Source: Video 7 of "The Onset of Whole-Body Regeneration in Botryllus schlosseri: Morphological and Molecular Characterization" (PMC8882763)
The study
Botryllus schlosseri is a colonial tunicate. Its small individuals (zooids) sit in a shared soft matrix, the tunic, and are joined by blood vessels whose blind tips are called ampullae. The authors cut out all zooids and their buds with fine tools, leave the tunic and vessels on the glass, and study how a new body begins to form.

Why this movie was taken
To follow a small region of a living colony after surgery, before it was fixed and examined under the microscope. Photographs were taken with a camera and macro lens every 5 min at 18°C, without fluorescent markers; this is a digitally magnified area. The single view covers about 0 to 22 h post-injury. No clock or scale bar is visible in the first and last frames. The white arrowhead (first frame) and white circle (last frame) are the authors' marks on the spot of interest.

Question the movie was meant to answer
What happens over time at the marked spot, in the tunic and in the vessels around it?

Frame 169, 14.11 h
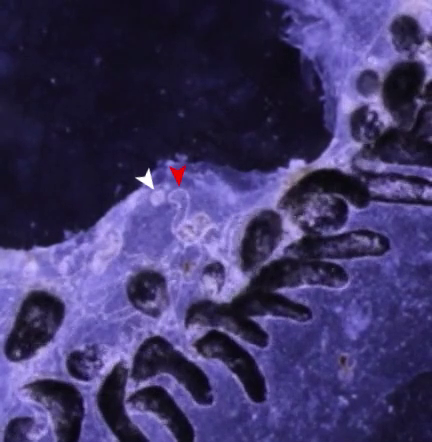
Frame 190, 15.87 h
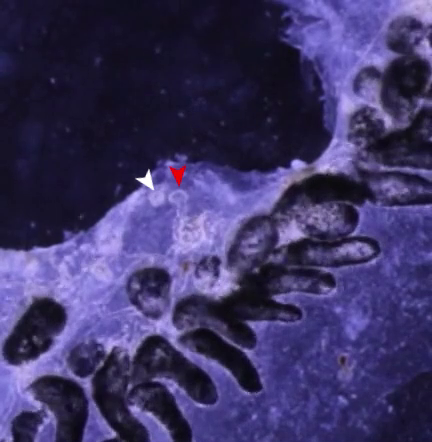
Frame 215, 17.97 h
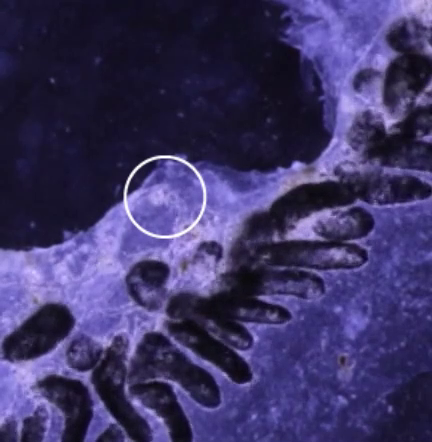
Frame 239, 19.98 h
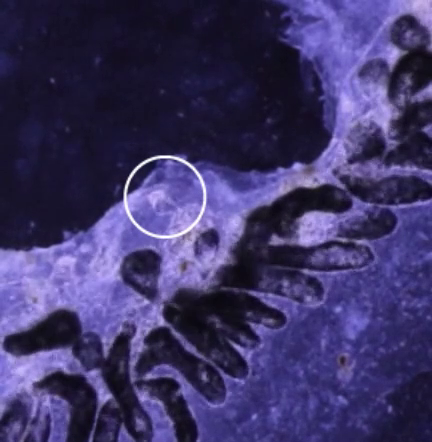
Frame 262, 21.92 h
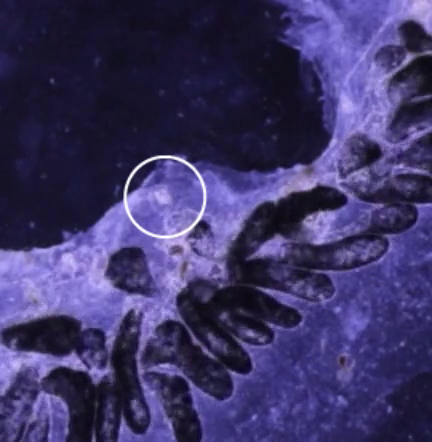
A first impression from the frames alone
A blind vessel tip bends to a nearly stationary pale body, spreads beneath it and opens a short-lived walled space. Seen: the severed vessel first draws away from the pale patch. Its tip later hooks back, touches the rounded body at about 17.5 h and spreads along the body's inner face. A dim space bounded by faint walls opens there and is gone by about 21.4 h, leaving one compact body. The body hardly moves before contact, so the vessel does most of the approaching. Known from the notes' source (PMC8675491): bud tissue left outside the vessels can reattach to them and develop. Inference: the vascular epithelium may recognise and capture a leftover tissue fragment. Separation, return and engagement by one vessel is more specific than general vessel regression. No shared lumen or double wall is resolved, so fusion, failed contact and resorption all remain possible.

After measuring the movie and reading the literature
A cut vessel reaches and joins leftover tissue
In one movie of a colonial sea squirt after surgery, the tip of a cut blood vessel stays hooked beside a scrap of leftover tissue, closes the last small gap at about 17.5-18 h and spreads along the scrap's inner side; the authors already report that these two fuse, and whether the scrap attracts the vessel is untested.

Not tested, and not testable here: whether leftover tissue attracts a vessel. That needs dead or inert targets and many tips. What follows is one event.

When the bodies are cut from a Botryllus colony, scraps of tissue stay in the tunic and can regrow once they rejoin the vessels. This movie follows one scrap beside one severed vessel. The encounter is real, but its description needs four corrections.

First, the vessel does not retreat and come back. From about 6 h its trunk shifts about 6 px away while its tip stays hooked near the body within about 1 px. The hook begins near frame 80, not 169. A pale band seems to link tip and body until about frame 77, so a tether may make the hook. One neighbouring stump behaves differently and retracts about 60 px.

Second, the body is not always still. It drifts about 10 px inward by frame 145 and only then stays put. The last closure, 2-4 px, is by the vessel, with walls merging at 17.5-18 h.

Third, the tip's wall then slides along the body's inner face, away from the retracting network, at about 6.3 px per hour. Two of four row bands give this; in the other two the tracker jumped to the trunk, and a bright band gave a slower fit. The kymograph line is plain to see, and drift is at most 0.4 px. Spreading or swelling of the tip fits better than pulling, but the cause is inference.

Fourth, the 'short-lived space' is best read as the dilated end of the vessel: its walls continue from the tip. It fades, but a faint wall remains at the end and in the published still. Confocal images of the same spot show a thin-walled chamber beside a double vesicle, with fusion marked. Fusion is therefore the supported outcome, from one fixed sample.

Contact recurs in two of three other movies; the hooked, creeping tip recurs in none. Movie 8 is mixed: on one line the body moves to the wall, on another the wall moves to the body. In Movie 9 an ampulla does most of the moving, amid a general shift. Movie 6 is unreadable.

The source paper names this event and proposes sprouting toward leftovers. PMC8675491 had reported reattachment of leftover buds, and PMC4173039 fusion between stumps. Only the order and rates were not found in print. The supplements opened do not show the event.

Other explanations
1. Tethering by a remnant link makes the hook as the trunk withdraws. For: pale link to about frame 77, still tip, moving trunk. Against: does not explain the late slide. 0.5 for the hook stage; compatible with later fusion.
2. Non-specific swelling or normal re-extension of vessels within about 24 h (PMC8675491) meets the body by chance. Against: neighbour stump retracts, but that is one stump. 0.4 for the closure and slide.
3. Overlap at different depths: 0.07; Fig 2K'' shows both in one confocal image with fusion marked.
4. Failed contact or resorption: 0.05; chamber persists at 22 hpi. Later fate not filmed.
5. Drift or splice: 0.02.

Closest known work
PMC8882763 (opened, source): same event, contact and fusion reported and tip sprouting proposed; left as new is only the order and rates. PMC8675491 (opened, passages): leftover secondary buds migrate, re-attach to vessels and develop; vessels regress then re-extend in about 24 h; the bud is the mover there. PMC4173039 (opened, passages): regenerating vessel stumps come into contact and fuse with nearby stumps; no leftover tissue. PMC3988187 (abstract only): vascular regrowth from resident cells.

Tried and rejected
Centroid captured by the white arrow in frames 113-201 except 121, replaced by edge and template tracking. First wall track followed the trunk before frame 200. Two of four slide bands jumped to the trunk. The earlier claim that Movie 8's body stays still while vessels do the approaching is withdrawn: on one of two lines the body does it. Speeds in micrometres not given: no scale.

